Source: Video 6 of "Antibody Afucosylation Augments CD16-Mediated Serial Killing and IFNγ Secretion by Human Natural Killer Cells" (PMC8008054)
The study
The authors compare an IgG1 anti-CD20 antibody with a version lacking fucose (anti-CD20-AF), which binds the NK cell receptor CD16 more strongly. They film contacts between primary human NK cells and antibody-coated target cells.

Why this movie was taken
It belongs to the experiments in a 3D gel (Matrigel), used as a more physiological setting than microwells. Targets are 721.221 B lymphoblastoid cells coated with anti-CD20-AF, mixed at one NK cell to three targets. NK cells (Calcein Red-Orange) are shown blue, targets (Calcein Green) green, and dead cells (To-Pro-3) red, over brightfield. This is a single enlarged region, by confocal microscopy with a 20x objective. The paper states one image every 3 min for 6 h; the printed clock advances about one unit per frame (00:00 to 01:49 over 110 frames), so it does not match that interval and its unit is unclear. No scale bar is visible in the first and last frames.

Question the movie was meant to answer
How does an NK cell in a 3D gel interact with coated target cells over time, and what happens to each cell?

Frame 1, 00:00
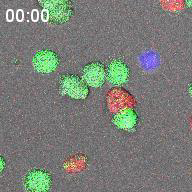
A lone NK cell sits in the gel about one cell width from a loose chain of antibody-coated B lymphoblastoid cells, touching none of them. Its rounded outline, with no visible leading edge or trailing uropod, suggests that it has not yet polarised, though one frame cannot show whether it is moving.

To kill, it must crawl through the matrix and make contact. Its CD16 can then bind the Fc portions of anti-CD20 on the target; the afucosylated Fc binds more tightly, which should favour strong signalling. From other work, CD16 clustering triggers calcium entry, actin remodelling and delivery of perforin and granzymes into the synapse. The movie asks how one NK cell divides its time among several such targets, and what this costs each cell.

Most targets are round and retain Calcein Green, so their esterases have worked and their membranes still hold the dye. One chain member is bilobed, perhaps two overlapping cells or a dividing one. A few targets are already To-Pro-3-positive, including one pressed against a live neighbour; their membranes are permeable and they keep only traces of calcein. With no NK cell visibly attached, they may have died during preparation or from earlier attacks, so they form the baseline, not kills attributable to this NK cell.

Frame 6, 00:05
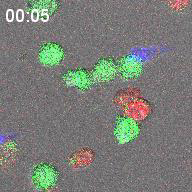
The NK cell has polarised and reached its first target. It lengthens over several frames, with a blunt front toward the chain and a narrowing rear, probably a uropod, then touches the end target at 00:05. CD16 can now engage the antibody coat, but the target still holds calcein and excludes To-Pro-3, so no lethal damage shows yet. The end target also shifts toward the NK cell more than the isolated target moves; the NK cell might be pulling, but the dead cluster shifts too, so gel movement is possible.

At the field's edge, another target dims in calcein and gains some To-Pro-3 signal before a second NK cell comes into view beside it. That NK cell may have attacked from outside the field, but the hit was not seen.

The central dead body now resolves into two parts, probably two overlapping corpses rather than the single one I described. The bilobed chain member rounds up and becomes bilobed again, which argues against division.

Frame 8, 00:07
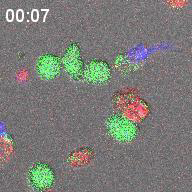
The NK cell has probably delivered its lethal hit to the end target, very soon after first contact. Within one frame of the touch, the target loses most of its calcein and its rounded outline; by 00:07 only dim, ragged patches remain beside the NK cell. Perforin pores would let this small dye escape, and the patches may be blebs or fragments. Clear To-Pro-3 staining has not appeared, perhaps because dye entry and DNA binding lag behind calcein loss, so a shift out of focus remains possible. The NK cell stays alongside, with a compact body and long uropod, so killing has not yet led to release.

At the field's edge, the other attacked target now stains strongly with To-Pro-3 while its NK cell stays attached, showing that calcein loss can precede obvious nuclear-dye uptake here.

The surviving chain separates from the damaged target and meets the formerly isolated live target, its bilobed member changing shape on the way. A small To-Pro-3-positive body appears nearby, of unknown origin.

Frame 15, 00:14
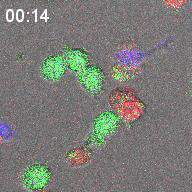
The first target's death is now confirmed: by 00:12 its remains begin to take up To-Pro-3, about five frames after the calcein loss, and the stain strengthens by 00:14. This supports lethal damage over a focus shift. Its membrane probably leaked small calcein before enough dye reached DNA to show, though damage that spread slowly would look similar. The faint stain lies on both sides of the NK cell, so the remains probably wrap around or lie behind it.

The NK cell stays attached without reaching the chain nearby; its body broadens while its uropod thins but persists. Continued CD16 binding to antibody on the corpse could hold it there; in rituximab-coated cultures, blocking CD16 shedding impairs NK release (PMC6122987), but this movie cannot test that. The second NK cell moves further into view at 00:14 as its dead target almost leaves the field, possibly the start of detachment.

Untouched targets keep their calcein yet stay active: the chain rearranges, and the target beside the corpses extends a lobe toward another dead cell. The small To-Pro-3-positive body passes the chain and leaves by 00:11, moving more than a target diameter per frame while the corpses barely shift. It is about two thirds of a target's width and carries a weak NK-dye signal that the target corpses lack, so it may be a dying NK cell or a piece of one, possibly dragged by something unseen.

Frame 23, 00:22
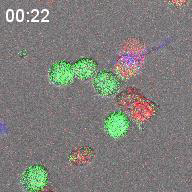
The NK cell stays on its first victim while that corpse becomes fully permeable. To-Pro-3 strengthens on both sides of the NK cell and the ragged patches merge into a more continuous body, so the dye probably now reaches most of the exposed DNA. To-Pro-3 also overlaps the NK body, most likely from the corpse above or below it. The NK cell's own death cannot be excluded, but its uropod still holds calcein.

Contact with a second target comes from the target side: the nearest chain member moves over and by 00:22 borders the corpse–NK complex. Faint NK extensions toward the chain suggest probing, though a synapse is not resolved. This target looks paler, but it had paled before touching and keeps a round outline without To-Pro-3, so no hit is established.

The target beside the older corpses withdraws its lobe, briefly forms another, then rounds up, still calcein-bright. The second NK cell has largely left view, so its detachment remains unresolved.

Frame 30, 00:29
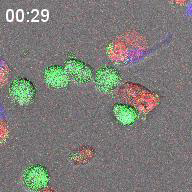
The NK cell is alive and moving over its victim's corpse, but it has not let go. Its body shifts to the chain-facing side by 00:26, then back across to the far side by 00:29, where it is stretched out with its uropod calcein-filled. This makes the earlier To-Pro-3 overlap most likely corpse signal rather than NK death. Such movement suggests the contact has loosened from a fixed synapse into a sliding one, perhaps a step toward release. The corpse turns too, and its stain resolves into a bright compact part and a paler, swollen part.

The neighbouring chain target touches the complex around 00:23–00:25 and is separate by 00:29, with calcein retained and no To-Pro-3. Brief contact therefore produced no visible kill, perhaps because the NK front never engaged it firmly.

The target beside the older corpses sends out a lobe and pulls itself against them, so it still moves actively. Other NK cells appear at the field's edges, some beside To-Pro-3-positive bodies whose deaths were not seen; a live target has also entered.

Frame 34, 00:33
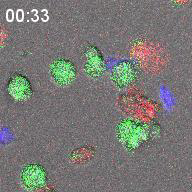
The NK cell is transferring from its first victim to live targets. Its front reaches the nearest chain target by 00:30, while its rear still stretches across the corpse through 00:32. By 00:33 most of its body lies between that target and the bilobed one, and the corpse has moved away. A thin trailing link may remain, so complete release is not certain. CD16 could now engage two fresh antibody coats, but both targets retain calcein and exclude To-Pro-3. Unlike the first attack, contact has not brought rapid dye loss; incomplete synapse formation or depleted lytic granules could explain this, and neither is measurable here.

The corpse looks larger and more diffuse without the NK body across it, perhaps through swelling or a focus shift.

Another elongated NK cell crawls in past the first corpse and reaches the older dead cluster's vicinity by 00:33. A lobed live target also enters and joins the target beside those corpses, so target motility is creating new cell contacts too.

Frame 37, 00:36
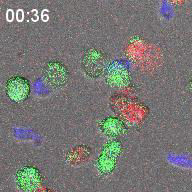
The NK cell has probably delivered a second lethal hit, to the bilobed target. By 00:34, one frame after the NK body was seen between its two new neighbours, that target loses much of its calcein and swells into a rounder, paler body with one bright patch. To-Pro-3 is still absent, as it was early after the first hit. My 00:33 suggestion of depleted granules now looks unlikely. By 00:36 the NK cell has left this victim and overlaps the nearest chain target, which stays calcein-bright. If the hit is real, release was far quicker than from the first corpse.

A different NK cell appears beside the next chain target at 00:35, stretched out, then compacts against it by 00:36 as its calcein turns dim and patchy. This is probably another hit, though focus could contribute.

Meeting targets is not automatic: the NK cell near the older corpses crawls away past the live pair without attaching.

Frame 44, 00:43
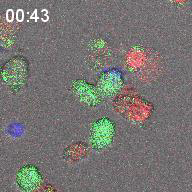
A second NK cell, the one on the next chain target at 00:36, is probably killing in series. It touches the bright target on its other side by 00:37; that target first deforms, then by 00:38 becomes pale and swollen with one bright patch, matching the earlier hits. The NK cell then returns to its first victim, which takes up To-Pro-3 from about 00:40, supporting perforin-type damage over focus shift. Its second victim keeps roughly half its calcein and has no clear To-Pro-3 yet, so only the first of these two deaths is confirmed.

The bilobed target hit around 00:34 shows faint To-Pro-3 by 00:43, so that hit now looks real, with slower dye entry than in the first victim.

The original NK cell, by contrast, stays spread over the nearest chain target while that cell remains round, calcein-positive and To-Pro-3-negative. Contact alone therefore does not set the timing of killing; incomplete granule polarisation, granule depletion or target resistance might delay it.

A lobed live target stretches to this pair by 00:40, then leaves its partner and stays beside it, placing itself within the NK cell's reach.

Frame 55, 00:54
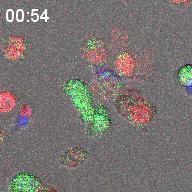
The original NK cell has probably killed a third target, after a long delay. The chain target it has covered since about 00:36 stays round and calcein-bright through 00:45, dims from about 00:48, then turns pale and ragged by 00:52. By 00:54 faint To-Pro-3 spreads through the remains, so target resistance, one of my 00:43 suggestions, was at most temporary. Calcein escapes over several frames rather than one, perhaps because fewer perforin pores formed or damage built up gradually; slower granule delivery or granzyme-driven apoptosis could also explain it. The NK cell flattens and stays beside the corpse, so this kill again does not bring prompt release.

A neighbouring victim gains To-Pro-3 while keeping one calcein patch, perhaps dye trapped in a sealed compartment.

A small, pale calcein-filled body appears at 00:44 where the lobed live target had pressed against the attacked cell, then fades by 00:52. It is probably a bleb or fragment torn from one of the touching cells, though which one is unclear. The two live targets regroup, touch the attacked cell around 00:47 and withdraw, still calcein-bright. One then stretches back toward the complex. Being nearby is not enough; the NK cell must engage them.

At the field's edge, another NK cell contacts a still-live target.

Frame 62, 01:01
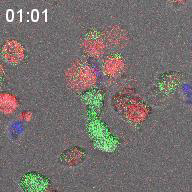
The third victim's death is now confirmed: its faint, ragged remains become a broad, rounded body that fills with To-Pro-3 by 00:58 and stains more strongly by 01:01. With its membrane open, water and dye probably enter together, swelling the corpse and spreading its nuclear contents, though some of the apparent growth could be the corpse turning or moving into focus.

The NK cell remains wedged between this corpse and a neighbouring one, now narrow and dim. It may be squeezed, partly out of focus or losing its own dye; overlapping corpse signal prevents a viability call. It moves only slightly from frame to frame, and every other NK body in view stays about three target diameters away, so this is almost certainly still the original cell.

The live pair presses against the fresh corpse from about 00:58, stretching and regrouping, but keeps its calcein; the NK cell lies on the corpse's other side.

At the field's edge, the target in contact with another NK cell moves inward and dims from about 00:59, becoming patchy by 01:01 as a clear swelling bulges from it. This is probably another hit that lets in water, still without clear To-Pro-3, and that NK cell already appears separated from it.

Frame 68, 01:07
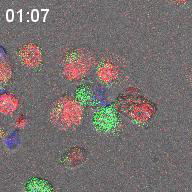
The NK cell has left the corpses and moved between the two live targets, so it now has a chance to engage both. It stays narrow between its dead neighbours through 01:05, thins toward the pair at 01:06, then appears as a broader body between them at 01:07. This makes the possible dye loss I raised at 01:01 less likely; squeezing or focus fits better. No other NK cell comes near, so the cell now facing these targets is the one that attacked the earlier three.

The live targets helped create this contact by repeatedly stretching and rounding against the cluster. The one nearer the corpses pales and flattens at 01:05–01:06, then is compact with calcein at 01:07. Neither takes up To-Pro-3, so no hit is established; a shape or focus change could explain the brief paling.

The third victim shifts to the pair's other side at 01:07 as the cluster rearranges, probably carried passively by cell traction or gel movement. At the field's edge, the dimmed target's swollen part fills with faint To-Pro-3 at 01:02, about three frames after its calcein fell, just before it leaves view. That supports a lethal hit by the NK cell there.

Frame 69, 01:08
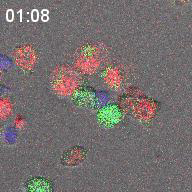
The NK cell now sits as a compact, calcein-filled body wedged against both live targets, so it is alive and placed to engage two antibody coats at once. The targets differ: the one nearer the corpses broadens and its calcein becomes paler and uneven, while the other stays round and bright. Paling with swelling resembles the early stage of earlier hits, so perforin damage to the first target is possible. However, this cell also paled at 01:05–01:06 and then recovered, and it excludes To-Pro-3, so spreading or a focus change would fit equally well. Sustained dye loss would be needed to call a hit.

The corpses swing around together: the large one beside the pair moves back toward the other two, which shift the opposite way. The separate dead cell below barely moves, so this is local rearrangement rather than field drift. Dead cells cannot crawl, so the NK cell and live targets probably drag them through adhesions or the matrix.

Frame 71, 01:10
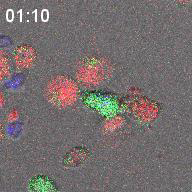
The NK cell is now pressed closely over or under both live targets, and neither has been visibly killed. The target nearer the corpses contracts and regains strong, even calcein by 01:09, so my suspicion of perforin damage at 01:08 now looks unlikely; lost dye would not return so quickly, and spreading or focus fits better. By 01:10 the two targets are drawn into one elongated body, with NK signal reduced to specks across it, probably because the NK cell is overlapped or flattened. Contact is extensive, but no lytic synapse can be resolved.

As they tighten, a compact corpse disappears from one side of the pair and a To-Pro-3-positive body appears on the other. It was probably displaced past them as the cluster rearranged. Sudden death of the round target is less likely, since earlier victims lost calcein several frames before staining.

Near the field's edge, another NK cell crawls inward between corpses, while one stays beside a small dead body.

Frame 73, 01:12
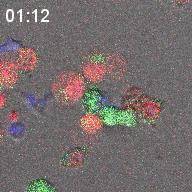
The NK cell stays engaged at the junction between the two live targets, and the two are responding differently. As the targets partly separate at 01:11, its body reappears as a small calcein-filled patch wedged between them, so it had been overlapped or flattened at 01:10, not lost. The target nearer the corpses is dimmer and patchy in both frames, which could be early perforin leakage. But it has paled and recovered twice and still excludes To-Pro-3, so a hit remains unproven.

The other target keeps strong calcein and by 01:12 stretches into a two-lobed body reaching toward the dead cells on its far side. That takes an active cytoskeleton, so it is not yet disabled, though it still borders the NK cell.

The compact corpse shifts about a cell width to lie beneath the dimmer target, supporting passive displacement at 01:10 over a sudden death. Near the field's edge, the inward-crawling NK cell leaves the corpses and appears as two patches, perhaps one forked cell heading toward this cluster.

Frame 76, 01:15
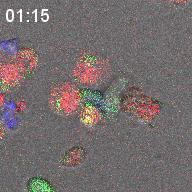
The NK cell has probably delivered another hit, this time to the target that still looked healthy at 01:12. That target stretches along the neighbouring corpses and its far end pales by 01:13–01:14, while the part nearest the NK cell stays calcein-bright. By 01:15 it has drawn back into a pale, ragged body with a faint extension. The NK cell remains wedged at the junction, now dimmer and overlapped. Perforin leakage fits this loss, but To-Pro-3 is absent, and spreading or a focus shift could also dilute the signal.

The other target narrows into a bent, patchy strip but keeps some calcein, so its fate is still open. Calcein now overlaps the compact corpse; a permeable cell should not regain dye, so part of a neighbouring target probably lies over or under it.

The NK cell near the field's edge gathers into one body by 01:13, supporting a single forked cell. It then turns back to join the NK cell beside the small dead body, contrary to my suggestion that it was heading for this cluster.

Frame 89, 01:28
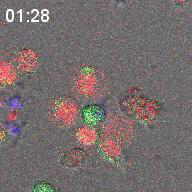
The 01:15 hit is now confirmed, and the NK cell has parted from this victim and stayed with the other live target. The pale target draws up beside its neighbour at 01:17. By 01:19 its ragged remains are elongated and displaced, with only traces of calcein. Faint To-Pro-3 is visible by 01:20 and strengthens to 01:28, resolving into a compact part, probably condensed nucleus, and a broad, dim, swollen part. Dye entry again trails calcein loss by several frames.

The surviving target rounds up by 01:17, regaining strong calcein, so its earlier patchiness was probably shape or focus rather than perforin leakage. NK signal persists within its outline, most likely an NK cell lying over or under it; internalisation cannot be excluded. This target excludes To-Pro-3 throughout, so prolonged contact has not yet killed it, but its lobes have stopped, perhaps an early effect of attack or simple confinement among corpses.

The compact corpse loses its calcein overlap as this target rounds, supporting my overlap reading. Near the field's edge, the two NK cells flanking the small dead body stop crawling. From about 01:21 they lose their smooth outlines and put out small knobs and spikes, most clearly by 01:28, while still holding dye and excluding To-Pro-3. This resembles blebbing and may be early apoptosis, though agitated protrusion on the spot could look similar.

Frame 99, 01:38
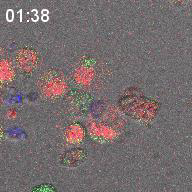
The remaining target in the cluster has probably been lethally hit, after long NK contact. It is still round and calcein-bright at 01:30, pales by 01:31, broadens while fading through 01:36, and is a faint, ragged body by 01:38. This sustained, one-way loss differs from its earlier recoveries. The gradual leak with swelling resembles the third kill and fits limited perforin damage that lets in water as dye escapes, though slow apoptosis could also contribute. Clear To-Pro-3 uptake is still absent, so death is not confirmed.

The NK cell slides out from the target's outline at 01:30–01:31 and stays against its edge, which makes the internalisation I left open at 01:28 unlikely. From 01:33 its body looks rounder and dimmer, with To-Pro-3 signal over it. The adjoining swollen corpse could supply that signal, but NK membrane damage is now a real alternative.

Near the field's edge, the two NK cells keep blebbing and one breaks up: by 01:37–01:38 it is a cluster of small pieces with a rounded, nearly dye-free body beside it, while the other buds a round body at 01:35–01:36 and then draws it close again. Fragmentation without To-Pro-3 entry suggests NK apoptosis with membranes still sealed. In rituximab-coated cultures about a quarter of NK cells that touched a target died within 8 h (PMC6122987), but the cause here is not shown.

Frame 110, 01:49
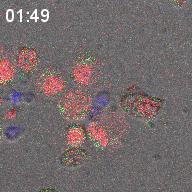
The last target's death is now confirmed: faint To-Pro-3 spreads through its ragged remains from about 01:39, and by 01:44–01:49 they form a broad, rounded body with only traces of calcein. Dye entry again trails calcein loss, as expected when a leaking membrane slowly exposes DNA while water swells the corpse.

The resident NK cell stays against this victim, dim, but the To-Pro-3 signal over it falls again by 01:43–01:45 instead of building up, so the NK membrane damage I raised at 01:38 looks less likely. Another NK cell enters at 01:42, stretches out by 01:45 and touches the resident by 01:46–01:47. At 01:48 an elongated NK cell lies clear of the cluster while the resident stays put, and at 01:49 two bodies adjoin again. These are therefore two cells, and the newcomer probably touches, leaves and returns rather than settling. It may have been drawn by chemokines or met the cluster by chance.

Near the field's edge, one blebbing NK cell remains in pieces beside its dye-poor fragment while the other has rounded up; neither crawls away or takes up To-Pro-3.

No calcein-bright target remains in this cluster. The resident NK cell can be followed with only brief overlaps to contact with five victims in turn, with variable delays and often lingering on corpses, and it still holds some dye at the end.

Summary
NK cells crawl through the gel, contact antibody-coated B cells and kill them in series. CD16 probably triggers the attacks by binding the antibody, and perforin probably opens the targets, but neither is imaged. A polarised NK cell reached its first target at 00:05. Calcein fell within one frame, and To-Pro-3 entered from 00:12. The NK cell lingered on this corpse until about 00:33, then probably hit the bilobed target at 00:34 and moved to its neighbour. That third target, covered since about 00:36, faded only from 00:48 and was clearly stained by 00:58. The same NK cell moved between two more live targets at 01:07. These lost calcein at 01:13–01:15 and 01:31–01:38, then took up To-Pro-3 from about 01:20 and 01:39. A second NK cell probably hit two neighbours between 00:36 and 00:38; only one stained before leaving view. Live targets also stretched, regrouped and approached NK cells, so both partners created contacts.

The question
The movie answers most of it. One NK cell polarises, finds a target, stays on the corpse and then takes on four more targets. All five lost calcein and later stained with To-Pro-3, matching the five kills in the authors' caption. The NK cell can be followed with only brief overlaps, and from 00:36 until a newcomer arrives at 01:45 no other NK body in view came within about two target diameters. An NK cell outside the focal plane cannot be excluded. A distant target without a visible NK contact stayed calcein-bright at least to 01:12, dimming only by about a fifth by 00:48, so bleaching does not explain the losses. The serial killer kept some dye to the end. Two other NK cells at the field's edge blebbed from about 01:21 and one fragmented, probably apoptosis, though neither took up To-Pro-3. Without uncoated or IgG1-coated targets, this movie cannot show what the antibody or its missing fucose contributes.

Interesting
1. Calcein loss precedes clear To-Pro-3 staining by about three to eight frames in several victims. Small pores may leak calcein first, with membrane failure later, or To-Pro-3 may simply take time to become detectable. I am confident of the order, less so of the cause. Test: add graded-size dyes and a caspase reporter, and compare perforin-deficient NK cells.

2. Contact-to-hit delay varies from about one frame to more than twenty, and the NK cell often lingers on corpses. Granule depletion, incomplete synapses, target resistance or continued CD16 engagement could explain this. In other work CD16 shedding helped NK cells leave rituximab-coated targets, and those that failed to leave died more often (PMC6122987). The variation is clear; the cause here is a guess. Test: image granules and calcium in NK cells, and block or induce CD16 shedding after a kill.

3. Live targets repeatedly lobe, stretch and press against corpses and NK cells, perhaps raising their own risk. The motility is clear; its effect on killing is uncertain. Test: track targets without NK cells, and inhibit myosin in targets only.

